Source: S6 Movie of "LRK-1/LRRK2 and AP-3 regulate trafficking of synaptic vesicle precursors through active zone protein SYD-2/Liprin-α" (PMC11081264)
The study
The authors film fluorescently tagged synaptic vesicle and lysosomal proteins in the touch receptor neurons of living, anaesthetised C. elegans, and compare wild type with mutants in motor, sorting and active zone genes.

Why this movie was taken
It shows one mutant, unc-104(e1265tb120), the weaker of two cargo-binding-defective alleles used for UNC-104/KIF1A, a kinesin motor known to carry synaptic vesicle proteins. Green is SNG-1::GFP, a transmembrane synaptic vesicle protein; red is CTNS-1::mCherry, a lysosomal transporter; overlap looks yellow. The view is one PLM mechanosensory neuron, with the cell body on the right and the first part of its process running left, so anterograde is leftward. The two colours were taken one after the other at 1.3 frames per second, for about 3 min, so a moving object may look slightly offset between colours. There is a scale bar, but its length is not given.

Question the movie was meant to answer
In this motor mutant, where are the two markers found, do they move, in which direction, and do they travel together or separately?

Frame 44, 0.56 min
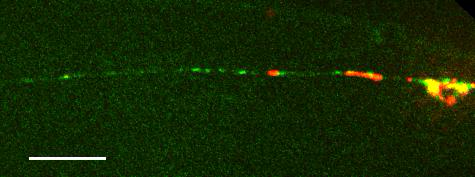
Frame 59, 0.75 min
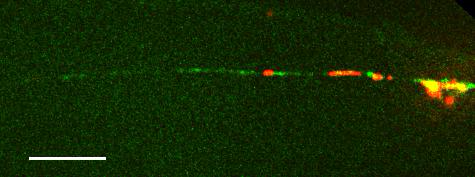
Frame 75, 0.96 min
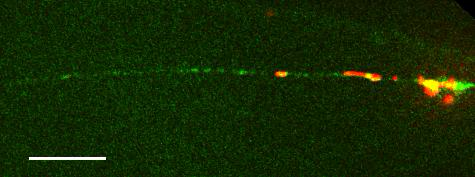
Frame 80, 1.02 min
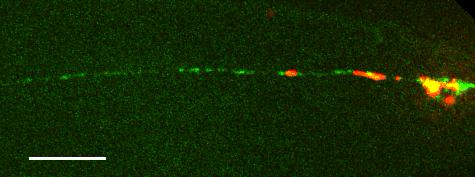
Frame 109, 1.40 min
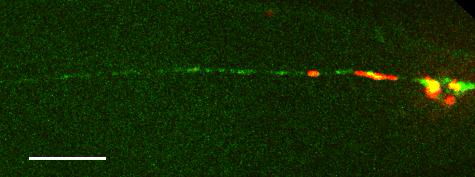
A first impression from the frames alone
Two separate CTNS-1 organelles often change direction together. Seen in sampled frames: both organelles drift outward between about 0.50 and 0.75 min, then both turn somaward from about 0.76 to 1.11 min. Both step outward at 1.19 min and back by 1.28 min. The round body and the SNG-1 puncta between them hold position, so movement of the whole worm or axon does not explain it easily. Inference: both organelles could ride one sliding microtubule, be linked by an unlabelled membrane or filament, or respond to a shared local change in motor activity. Independent motion that matched by chance is also possible: they move oppositely around 0.25-0.34 and 1.28-1.37 min. If real, apparent motor tug-of-war on each organelle would need a different explanation.

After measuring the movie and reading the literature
Two lysosomal bodies show no steady joint movement
Two lysosome-like bodies in one worm nerve fibre drift the same way for part of a three-minute movie, but tracking every frame shows they move oppositely at other times and, overall, no more together than chance.

First, what counts against me. Over frames 64-119 the two bodies do move alike (r 0.41-0.70, p 0.061-0.014), though I picked that stretch after seeing the tracks. Corrected for choosing a window, p is 0.04-0.135. The decisive test, imaging microtubules or motors with CTNS-1, cannot be run here, nor is there a second unc-104 movie.

Axonal lysosome-like compartments carry opposing motors and often reverse. The reader proposed that a tubule and a body farther out reverse together in this unc-104 mutant, perhaps on one sliding microtubule.

Seen: both bodies move tens of pixels while SNG-1 puncta stay within about half a pixel, so drift is not the cause. They share a somaward run at frames 64-79 and a small outward step at 85-93.

Also seen: the described joint outward drift did not happen. The outer body turns at frame 50; the tubule continues outward until frame 61. Across all 119 shared frames of this one pair, r is 0.06-0.12 (p 0.31-0.43), and only 2 of 7 or 3 of 10 turns match, as by chance. Drift correction and four thresholds change nothing. Synthetic tracks with 30% shared motion throughout were detected; brief sharing was not simulated. Opposite motion at frames 40-63 (r -0.91) contradicts the description, but such spells also arise by chance (p 0.14). Separation of 38-86 px within the window excludes a continuous rigid link for this pair.

Elsewhere, 0 of 5 wild-type and 0 of 2 apb-3 mobile pairs exceed shifts at 3 frames. One wild-type pair has low p at 8 frames on very few shifts. Of 5 nearly stationary lrk-1 pairs, one survives drift removal but has p = 0.08 once a passing body is excluded; it stays unresolved.

I viewed every main and supplementary figure of the source (Fig 1-7, S1-S7). It reports bidirectional CTNS-1 movement, including unc-104 fractions in Fig 1D, but plots no pairs. The nearest opened papers are a minimal system in which dynein and kinesin-3 reverse vesicles without regulators, and a hypothesis of cargo co-migration with moving microtubules, which this movie does not support.

Conclusion for this one pair: steady coordination is not shown, and independent transport with chance overlap is about 85% likely. The mechanism is inferred and untested. A brief shared influence in frames 64-119 remains possible (about 7%). Nothing new is established.

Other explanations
1. Continuous rigid link, or both riding one sliding microtubule: excluded as a continuous state for this pair by separation 38-86 px in the window and slope 0.46-0.65, r2 0.10-0.21. A transient state in frames 64-119 is not excluded; about 4%.
2. Elastic unlabelled link: no zero-lag whole-track correlation, best lagged r 0.29. No membrane or filament label, so the decisive test cannot be run; about 3%.
3. Shared local change in motor activity: the neighbouring red spot does not join in (outer-spot r 0.07-0.17, p 0.13-0.21; tubule-spot -0.09 to 0.03). Motor activity untested; about 6%.
4. Drift, worm movement or splicing: not the cause; puncta steady, drift correction leaves r 0.08-0.09; under 2%.
5. Tubule stretching rather than sliding: length 32.6-34.6 px in the 25 frames where its rear end is free. Length is unmeasured elsewhere; when overlapping, the round body's inner edge moves with the tubule end (r 0.60), consistent with sliding. This affects what the end position means, not the correlation.

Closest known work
PMC10662051 (opened, abstract and start of introduction), nearest for my explanation: dynein and kinesin-3 on purified vesicles give runs, pauses and reversals without regulators. Same: reversals need no outside coordinator. Differs: in vitro, KIF16B, single vesicles.
PMC13015778 (opened, passages), nearest for the reader's idea: hypothesis that cargoes co-migrate with moving microtubules, built on neuronal nuclear migration; cites microtubule movement in mature neurons. Differs: hypothesis, no paired lysosomes; not supported by this movie.
PMC11081264 (source, opened): same neuron and markers, bidirectional CTNS-1 movement; no pair analysis.
PMC9452499, PMC9882315, PMC11156585 (abstracts in search only): bidirectional lysosomes; hitchhiking.
Left as new: nothing established; only the unproven frames 64-119 similarity.

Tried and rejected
- First kymograph band cut off the process; redone.
- Wild-type B-C r 0.66-0.72: both trackers on one object; other a check wild-type and apb-3 tracks also strayed; replaced by guided tracks. Wild-type C-D 8 frames (r 0.36, p 0.00) came from the same faulty C track.
- lrk-1 A-B: raw r 0.34, p 0.00; repeated without interpolation 0.20, drift-removed 0.17, p 0.15. 
- lrk-1 A-D: drift removal does NOT abolish it (r 0.27, p 0.00), correcting my earlier suggestion of drift. A's apparent width jumps at frames 12-15 as another body passes; frames 19-45 alone give r 0.30, p 0.08, n 24, with sub-pixel to few-pixel moves. Unresolved, not counted either way. lrk-1 C-D at 8 frames r 0.23, p 0.00 has few shifts; 0.07, p 0.23 at 3 frames.
- r = -0.91 as proof of independence: withdrawn; such extremes occur by chance (p 0.14).
- apb-3 A follows a wide saturated body coarsely.
- Not run or not possible: partial-time positive control, microtubule or motor imaging, another unc-104 movie.

